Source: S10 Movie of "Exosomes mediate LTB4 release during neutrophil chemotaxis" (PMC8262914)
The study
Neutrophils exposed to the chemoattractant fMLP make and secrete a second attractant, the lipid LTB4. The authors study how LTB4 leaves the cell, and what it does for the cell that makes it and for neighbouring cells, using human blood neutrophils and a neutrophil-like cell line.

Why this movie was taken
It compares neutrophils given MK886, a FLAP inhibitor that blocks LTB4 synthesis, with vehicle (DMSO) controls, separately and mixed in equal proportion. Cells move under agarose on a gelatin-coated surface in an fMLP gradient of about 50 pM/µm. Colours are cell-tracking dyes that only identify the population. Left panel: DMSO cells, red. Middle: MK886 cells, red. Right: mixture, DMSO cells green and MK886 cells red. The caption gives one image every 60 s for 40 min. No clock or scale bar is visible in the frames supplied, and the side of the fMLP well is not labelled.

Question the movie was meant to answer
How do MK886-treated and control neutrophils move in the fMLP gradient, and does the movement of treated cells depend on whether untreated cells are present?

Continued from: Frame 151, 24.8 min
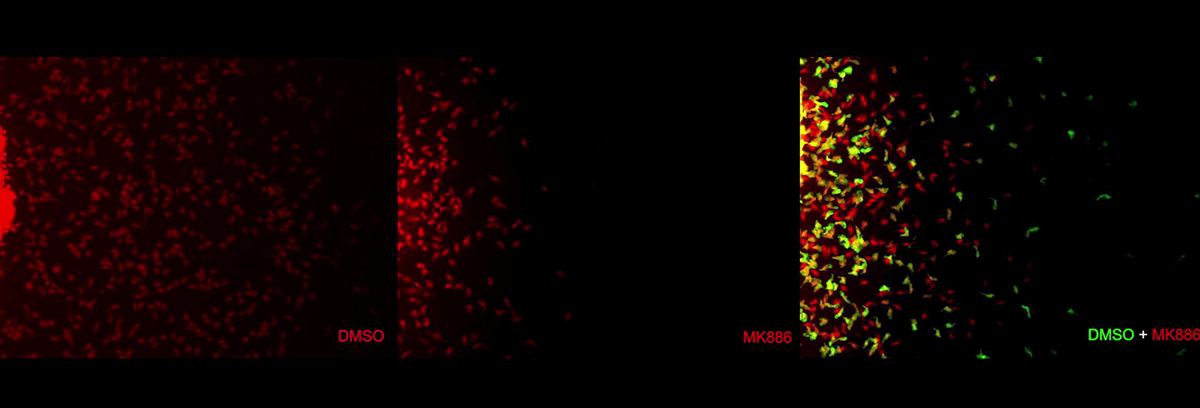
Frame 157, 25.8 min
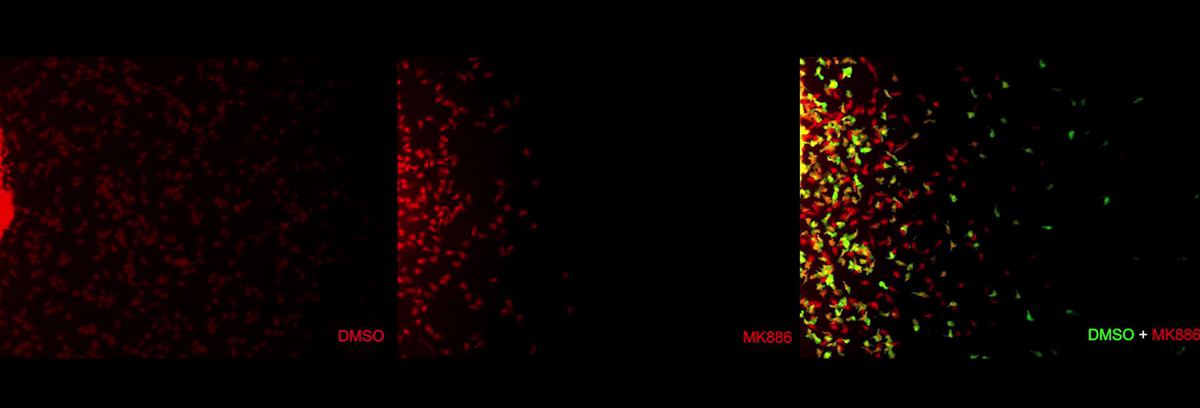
The foremost bright DMSO neutrophil in the mixture is probably shifting from extension to rear retraction. The bent cell that was stretching as it advanced is now compact, with its body less than a length farther out, as expected if myosin pulls the rear up after the front extends. The closer tracking of the gradient seen in the last interval is not sustained across the group: one DMSO cell probably gains about a length, the faint far ones gain about half, and others hold their place.

In the MK886-only panel, the leader again moves mainly sideways, while a neighbouring outlier gains about half a length outward, so slow fMLP-driven movement continues. MK886 cells in the mixture are too faint and crowded to follow, leaving the rescue case unchanged.

DMSO cells alone reshuffle beside the reservoir, closing some spaces and opening others, with no further advance at their front in this minute. Separate cells at the reservoir's flank stand out just as the dye dims, which is no evidence that the mass is loosening.

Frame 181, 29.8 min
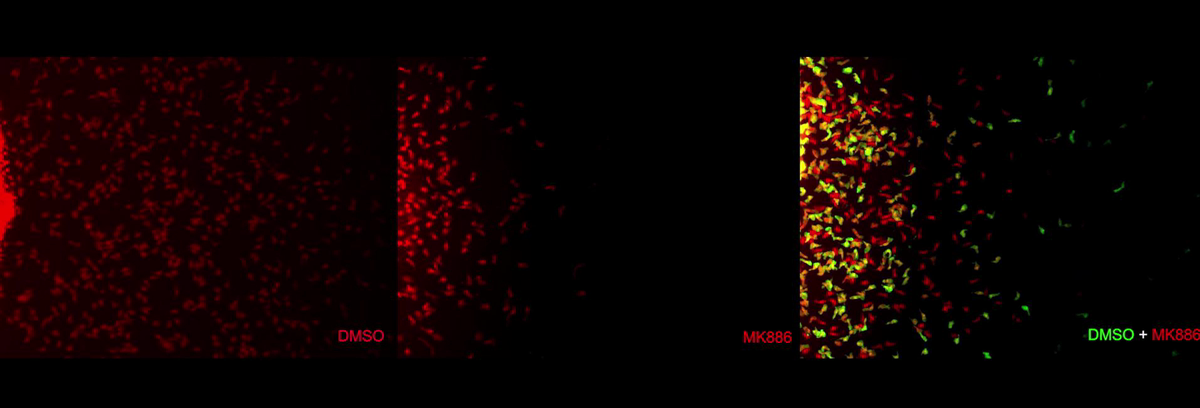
The MK886 neutrophils alone keep a slow but sustained outward course. Over four minutes some outliers gain one to two cell lengths, one nearly three, and the leader about one, while most cells stay crowded. That again fits fMLP steering a few cells without LTB4 amplification.

MK886 cells in the mixture spread a little more densely through the space beyond the crowd, interspersed with DMSO cells, but their front holds its position. Their gain here is no larger than that of MK886 cells alone, so this interval does not add support for rescue by DMSO-derived LTB4.

The bright leading DMSO cell gains one to two lengths in the first two minutes, then stalls while stretched and bent, so its polarised shape outlasts its forward progress. Within the crowd, one DMSO-rich group loosens while another persists throughout; local attraction, adhesion or crowding could hold it together, so not every grouping is fleeting.

DMSO cells alone continue to fill the gap: their front moves about one length closer to the far side of the field, although brightening of their dye at the end exaggerates the number of cells.

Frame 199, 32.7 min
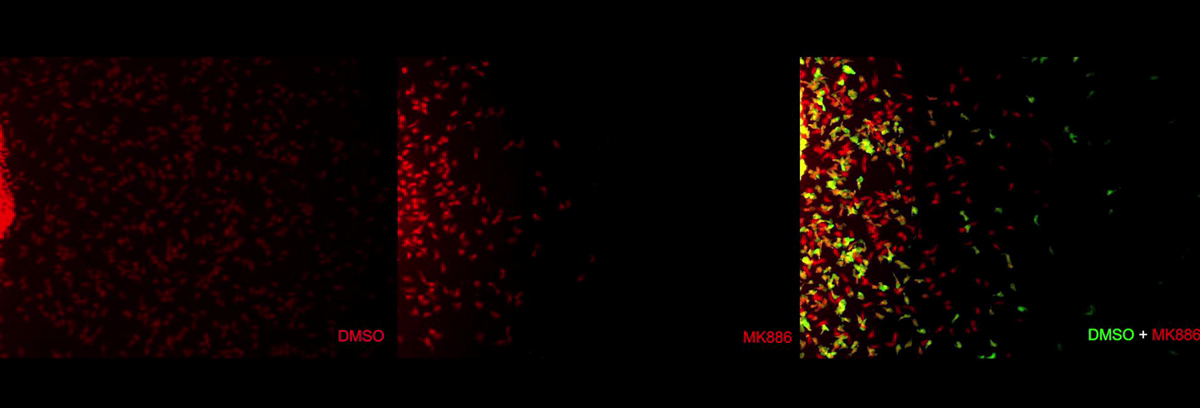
The foremost bright DMSO neutrophil in the mixture has lost the polarised shape it kept while stalled. It shortens into a compact form and slips back about one cell length over three minutes, so it is probably withdrawing its front rather than pulling up its rear. Several other DMSO cells ahead of the crowd also hold their places for all three minutes, but a fainter one gains two lengths or more to draw alongside the leader. Stalling is therefore not general and does not by itself point to loss of the fMLP cue.

MK886 cells alone do better than these stalled DMSO cells: two outliers gain about one and a half lengths or less, and one overtakes the previous leader, which moves only sideways. FMLP-driven migration thus persists with LTB4 synthesis blocked, though in few cells. MK886 cells in the mixture show no clear advance of their margin, so rescue gains no support here.

DMSO cells alone rearrange near the reservoir, and their front now nears the far edge of view. The number beyond ten lengths from the edge has stopped rising, so entry into the gap is slowing or is balanced by cells leaving the field.

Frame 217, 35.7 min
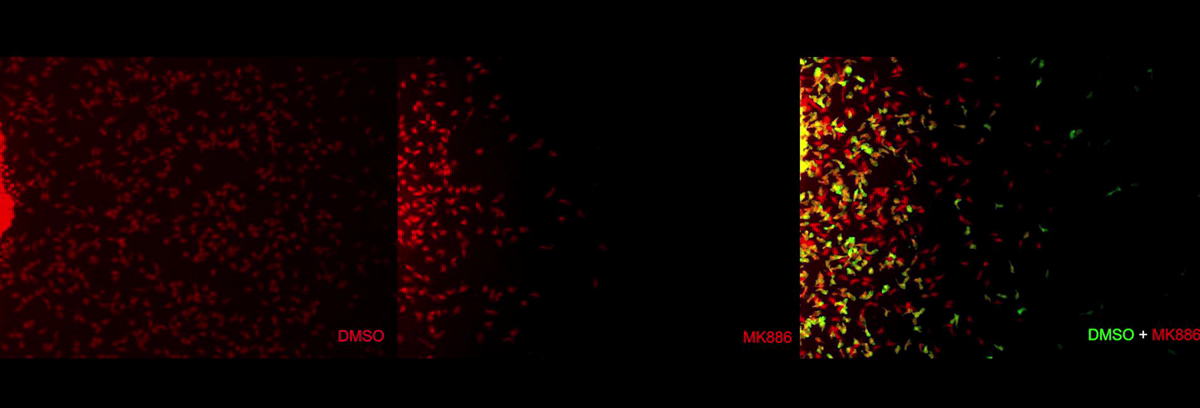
The foremost bright DMSO neutrophil in the mixture repolarises after its retraction. It pushes out a short front, and in the last minute stretches into a long, oblique cell, yet its body gains only about half a length. Its earlier slip back was therefore a pause for resetting polarity, not lost responsiveness. The fainter DMSO cell that had drawn alongside passes it, briefly end to end with it, and gains about two lengths; fMLP guidance therefore still works at this place, and the leader's stall is its own. Two DMSO cells behind draw together without advancing, which could be adhesion or chance.

MK886 cells alone again supply clear movers. The farthest traceable one and another outlier each gain one to two lengths, and cells behind them thin out into the gap. Slow advance without LTB4 is thus sustained, so inhibition reduces recruitment rather than abolishing chemotaxis. In the mixture, MK886 cells fill in just beyond the crowd, and their front gains about one length. That resembles the gain alone, so it adds little evidence for rescue.

DMSO cells alone rearrange into changing clusters and gaps near the reservoir, without a visible relay wave or lasting stream.

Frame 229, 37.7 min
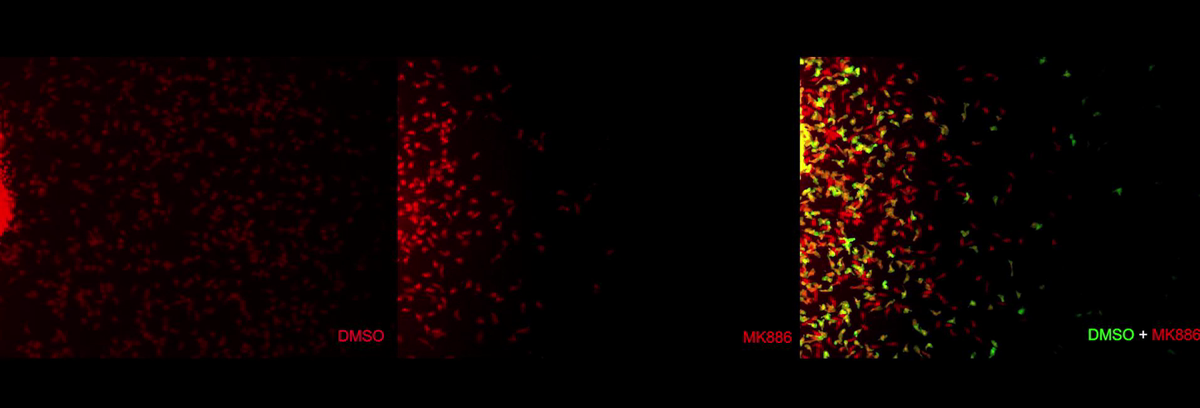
The foremost bright DMSO neutrophil in the mixture loses its polarised shape again: the long, oblique cell shortens into a compact body within the first step and its body gains about half a length by the end. Repolarisation therefore did not restart sustained migration; the cell probably cycles between protrusion and retraction without a productive grip on the gelatin. Other bright DMSO cells ahead of the crowd also hold position or slip slightly back, but the fainter neighbour that passed it gains about two more lengths, so cells in the same place keep chemotaxing and the stall is a property of individual cells.

MK886 cells alone do somewhat better than the stalled cells. Their farthest traceable cell gains about half to one length, mostly in the first step, while another outlier moves chiefly sideways and several form a loose group without an obvious shared course. FMLP probably still sustains slow, imperfectly steered movement without LTB4.

In the mixture, a string of cells at the crowd's margin appears and then disperses, favouring brief contact over a stable stream. MK886 cells there show no clear collective gain, leaving rescue unchanged. DMSO cells alone keep reshuffling, with no further advance of a front already close to the far edge of view.

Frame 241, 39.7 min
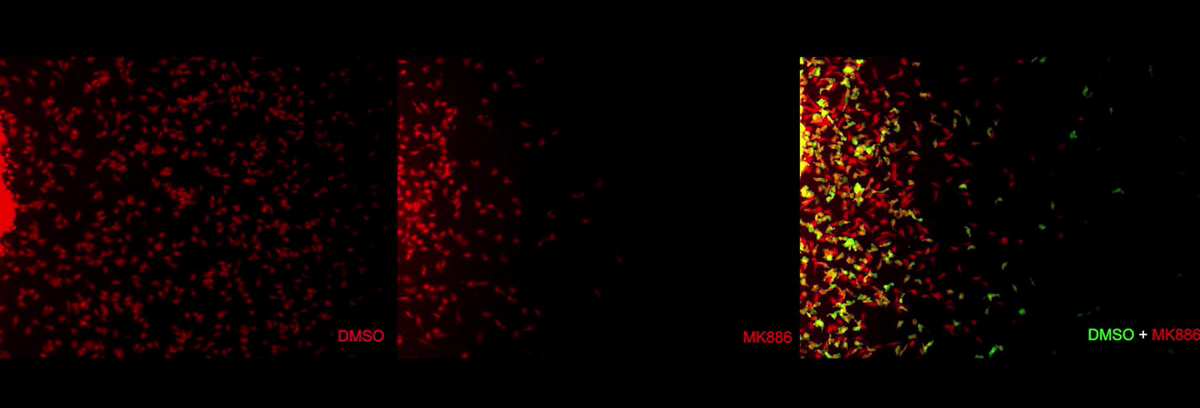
The neutrophils end much as they have been: cells that make LTB4 hold the farthest ground, while individuals alternate between crawling and stalling. In the mixture, the foremost bright DMSO neutrophil stays in place and lengthens slightly, and two other bright cells gain nothing. Another DMSO cell stretches and becomes compact again for at most half a length. The fainter neighbour that passed the stalled leader gains about two more lengths obliquely, so the stalled cells are not evidence that the gradient has collapsed.

MK886 cells alone still creep outward: the leader and another outlier each gain about one length, while a third makes no net progress, consistent with weak guidance by fMLP itself. MK886 cells in the mixture now outnumber DMSO cells beyond ten lengths from the edge, roughly 75 to 60, but they gain little in this interval and their farthest members still trail the DMSO cells. Rescue by shared LTB4 is therefore probably partial, though starting distributions may differ. DMSO cells alone occupy most of the gap, in loose, changing clusters that their brighter dye makes easier to see.

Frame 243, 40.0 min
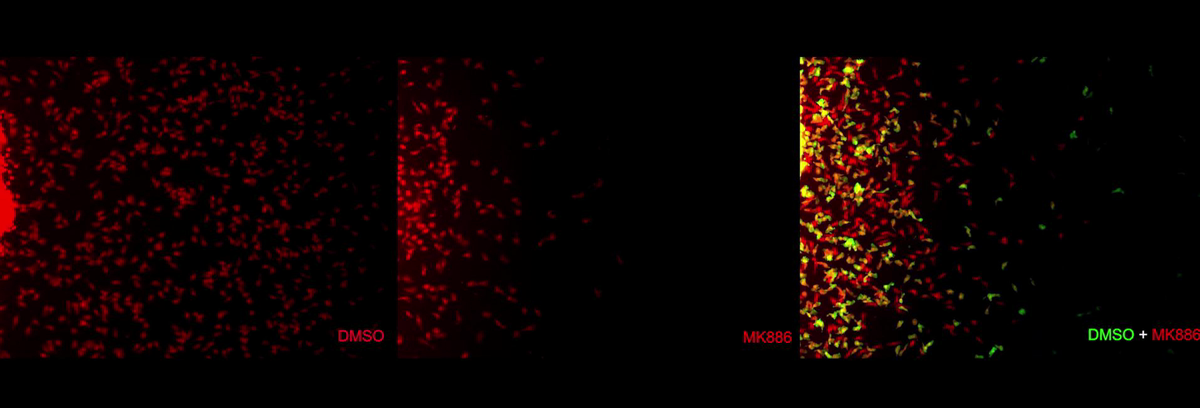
The neutrophils show no movement between these frames: in all three populations, every cell I can follow keeps its position and shape, even those that had been changing within a minute. With one image taken every 60 s, this is most likely the last image shown again, so it is not evidence that the cells have stopped or that the gradient has faded.

The end state therefore stands as described. DMSO cells alone occupy most of the gap, few MK886 cells alone get beyond their crowd, and in the mixture MK886 cells spread among DMSO cells but do not reach the farthest ones. That fits fMLP driving basic chemotaxis while LTB4 extends recruitment, with LTB4 from DMSO cells probably giving partial help to cells that cannot make it. The movie does not show LTB4 itself, and differing starting distributions remain an alternative.

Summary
Neutrophils crawl up the fMLP gradient by repeatedly extending actin-rich fronts and retracting their rears. From other work, fMLP also makes them release exosomes carrying LTB4 (PMC4711796), which acts on the producer and its neighbours to sustain polarity and recruitment (PMC12922757).

DMSO cells alone were already well into the gap at 0 min. Their front advanced about 15 cell lengths in the first 20 min, and cells beyond ten lengths from the edge rose from about 40 to 350 by 30 min, then levelled off near 380, without a visible relay wave. MK886 cells alone stayed crowded near the loading edge but remained motile: their front gained about one length in the first 10 min and about seven in the next 30, so fMLP probably guides them without LTB4.

In the mixture, DMSO cells led from the start. The MK886 front gained about six lengths between 2 and 10 min, against less than one alone, then only about four by 40 min. MK886 cells mingled with DMSO cells but stayed behind the farthest ones. Many leading DMSO cells turned, stalled or repolarised, especially after 28 min.

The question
The movie answers partly. The weaker recruitment of MK886 cells alone is well supported: at 40 min about 30 lie beyond ten lengths, against about 380 DMSO cells alone. Dependence on untreated cells is supported mainly by 2–16 min: the MK886 front advances far more among DMSO cells than alone, and one MK886 leader covers about nine lengths from 10 to 16 min while the MK886-only leader gains about two. This fits partial rescue by shared LTB4. After about 16 min, gains in the mixture are no larger than those alone, and both populations in the mixture slow from about one length per minute to half, the pace of MK886 cells alone, so the benefit appears to fade. MK886 cells in the mixture also started somewhat farther out, and unequal crowding and fluctuating dye limit comparison. LTB4 is not imaged, so another secreted factor or contact could contribute.

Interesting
1. DMSO cells beyond ten lengths in the mixture level off near 55–60 from about 7 min, while those alone keep rising and MK886 cells in the mixture rise from about 10 to 77, outnumbering them there after 30 min. Fewer producers, or MK886 cells removing LTB4, could weaken amplification. Confidence in the plateau is moderate and in the cause low, because loading and dyes differ. Vary the producer fraction at fixed density, swap dyes, and use BLT1-deficient cells as partners.

2. Polarised shape and progress separate. The foremost bright DMSO cell stalls at 28 min, is stretched at 29.8, compacts and slips back about one length by 32.7, stretches again by 35.7, then compacts by 37.7 with little gain. A fainter DMSO neighbour passes it and travels about seven lengths from 32.7 to 39.7 min, so a local loss of fMLP is unlikely. Poor grip or receptor desensitisation could explain the stall. I am confident of the behaviour, not the cause. Image actin, myosin and traction, and vary the substrate or fMLP dose.

3. Cells carrying both dye signals are common in the mixture's crowd from 0 to 40 min. In the far DMSO cells, the MK886-dye share grows mainly because their own dye fades. Overlap or bleed-through is likeliest; dye or membrane exchange is possible. Confidence is low. Test with single-dye controls, confocal imaging and sorting of dual-positive single cells.

